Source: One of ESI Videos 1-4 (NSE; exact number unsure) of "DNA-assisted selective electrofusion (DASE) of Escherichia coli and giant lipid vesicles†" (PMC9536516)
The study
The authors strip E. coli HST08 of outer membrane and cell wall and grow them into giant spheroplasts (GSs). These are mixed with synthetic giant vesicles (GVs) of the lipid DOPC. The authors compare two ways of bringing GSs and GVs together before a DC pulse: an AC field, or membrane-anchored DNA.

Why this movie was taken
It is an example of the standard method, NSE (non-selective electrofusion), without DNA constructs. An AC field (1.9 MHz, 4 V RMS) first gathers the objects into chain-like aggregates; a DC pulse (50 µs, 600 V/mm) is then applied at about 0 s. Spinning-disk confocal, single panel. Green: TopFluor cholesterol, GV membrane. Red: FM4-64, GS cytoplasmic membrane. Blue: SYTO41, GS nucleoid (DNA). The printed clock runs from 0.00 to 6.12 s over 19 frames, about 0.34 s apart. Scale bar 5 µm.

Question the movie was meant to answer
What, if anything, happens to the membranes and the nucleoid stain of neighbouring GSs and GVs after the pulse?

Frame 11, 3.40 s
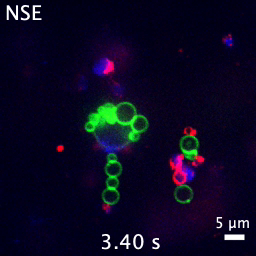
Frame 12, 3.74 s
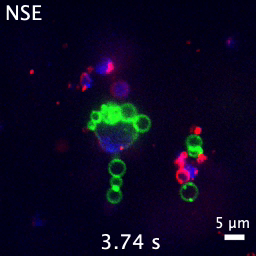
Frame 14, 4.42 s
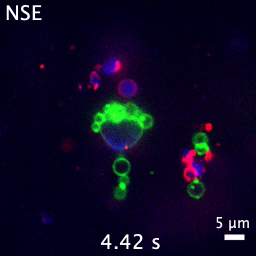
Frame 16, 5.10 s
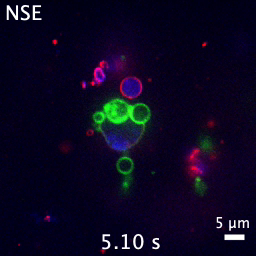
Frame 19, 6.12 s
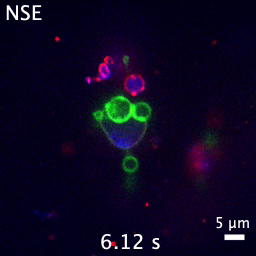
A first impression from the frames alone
DNA stays at its probable entry pole as a wall-hugging mass for almost 3 s. Frames: SYTO41 stays densest on the former GS side from 3.40 to 6.12 s. It shifts between a lopsided patch, a crescent following the wall and a mass in the tip, with only dim stain toward the GV clump. Known: unbound small dye would cross this lumen within about a second, whereas a bacterial chromosome moves far more slowly. Inference: the nucleoid may remain compact, stay tied to former GS membrane, or be enclosed in gel-like cytoplasm that has not mixed. A further option is that the AC field, if still on, polarises the DNA and holds it in the strong field near the tip and string. Vesicles made this way would be spatially patterned, not well mixed.

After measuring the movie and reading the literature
Bacterial DNA stain lingers on its entry side
In one filmed fusion of a giant bacterial cell with a lipid vesicle, the DNA stain became about half as bright and then stayed mostly on the bacterial side for about three seconds, which is consistent with very large DNA moving slowly, although the cause was not tested.

The cause of this retention is untested: the movies hold no soluble marker, no z-stack and no AC-off comparison of the same event. What is seen is one hybrid in which DNA stain stays on the former spheroplast side. Across five measurable events, a clear lasting one-sided mass occurs in two, and one lying against the entry wall in one only.

In the main movie the quarter nearest the tip is about three to six times brighter than the quarter next to the vesicle clump in frames 11-19 (66 against 22 in frame 11; 108 against 23 in frame 19). Polarity stays at 0.54-0.73. The signal is unsaturated. The asymmetry is visible from frames 8-9. However, summed blue in the lumen doubles and its section grows over frames 10-19, so the optical section changes and trends cannot be read as pure redistribution. The claimed shape changes are small, and 'wall-hugging' is partly the geometry of a narrow tip.

The dense quarter is about half as bright as the spheroplast was. The simplest reading is partial dilution or swelling as the neck opens, then slow movement of very large DNA. A rough bound puts relaxation at 28 s or longer, D at or below 0.3 um2/s, against 137 um2/s for calcein in cell-liposome electrofusion. Chromosomes released from B. subtilis spheroplasts take minutes to reach stable size. This is ordinary polymer behaviour.

Other movies both help and hurt. A Z-DASE event made without AC keeps a ball of stain, but 2.6-3.5 um from the wall. This speaks against a need for AC in that event and against wall attachment there. A second NSE event spreads most stain in about 1 s, polarity falling from 0.52 to about 0.25, and its residual patch leaves the entry side. So slow diffusion alone does not set the outcome. A third NSE event is ambiguous, and an L-DASE hybrid looks even by eye. Gel-like cytoplasm, a tether, AC in this event, and an overlying body remain possible.

The paper shows this event in Fig. 5 and describes spreading; Fig. 6 plots spreading in another event. Figs S3 and S9 were also viewed; the images of Figs 1, 8, S4, S5, S7 and S8 were not. Left as new is a measured, unremarked asymmetry in one event, and its variability. Stable patterning of hybrids is not shown.

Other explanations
1. Unmixed viscous or gel-like GS cytoplasm carrying the DNA: ~18%. For: stain stays as a lobe; no soluble marker to exclude it. Against: brightness already halved; s011 mixes fast.
2. DNA tethered to former GS membrane: ~7%. For: in the main movie the densest stain lies near the tip wall. Against: the s005 ball is 2.6-3.5 um from the wall and the s011 patch leaves the entry side; wall contact is partly geometric.
3. AC field holding DNA at the tip: ~5%. For: NSE, chain stays aligned. Against: s005 had no AC, so AC is not needed there; this does not exclude it in the main movie. The paper does not say whether AC continued after the pulse.
4. Overlying unfused body or focus haze: ~10%. For: lumen section and summed blue change, other bodies move in and out of focus, no z-stack. Against: the GS disc vanishes at frame 8, the stain edge follows the product's own wall, no red ring surrounds the mass.
Saturation and green bleed-through do not explain it; bleaching would lower the signal, which did not fall.

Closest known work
PMC9536516 (opened, source) is nearest: same event and gradual SYTO41 spread; what is left is only a measured, unremarked asymmetry in one event and its variability across 5 events. 
PMC6082288 (opened in passages): cell-giant liposome electrofusion, calcein D 137 um2/s, time constant 1.06 s; small dye, no chromosome. 
PMC11873781 (opened in passages): B. subtilis chromosomes released from spheroplasts expand and reach stable size within minutes; lysis in a chamber, not fusion. 
PMC4167692 (opened in passages): HeLa-GUV electrofusion delivering beads; no passage seen on DNA position. 
PMC12009437 (search snippet only): membrane-proximal E. coli nucleoid; a lead, not a test.

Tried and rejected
Saturation and green bleed-through: rejected. AC as necessary for retention in general: rejected by 1 event (s005), not tested in the main movie. First lumen mask leaked and was redone. The automatic s005 lumen mask was contaminated by bright neighbours, so only its local ball profile is used. The s005 ball brightens (135 to 228) while far-lumen stain falls (27 to 6): re-compaction or focus change, not claimed. The upward tip/clump trend over frames 10-19 (p = 0.036) and rising summed blue are confounded by section change and not claimed. s002 was judged by eye. Searches found nothing closer than the source paper.

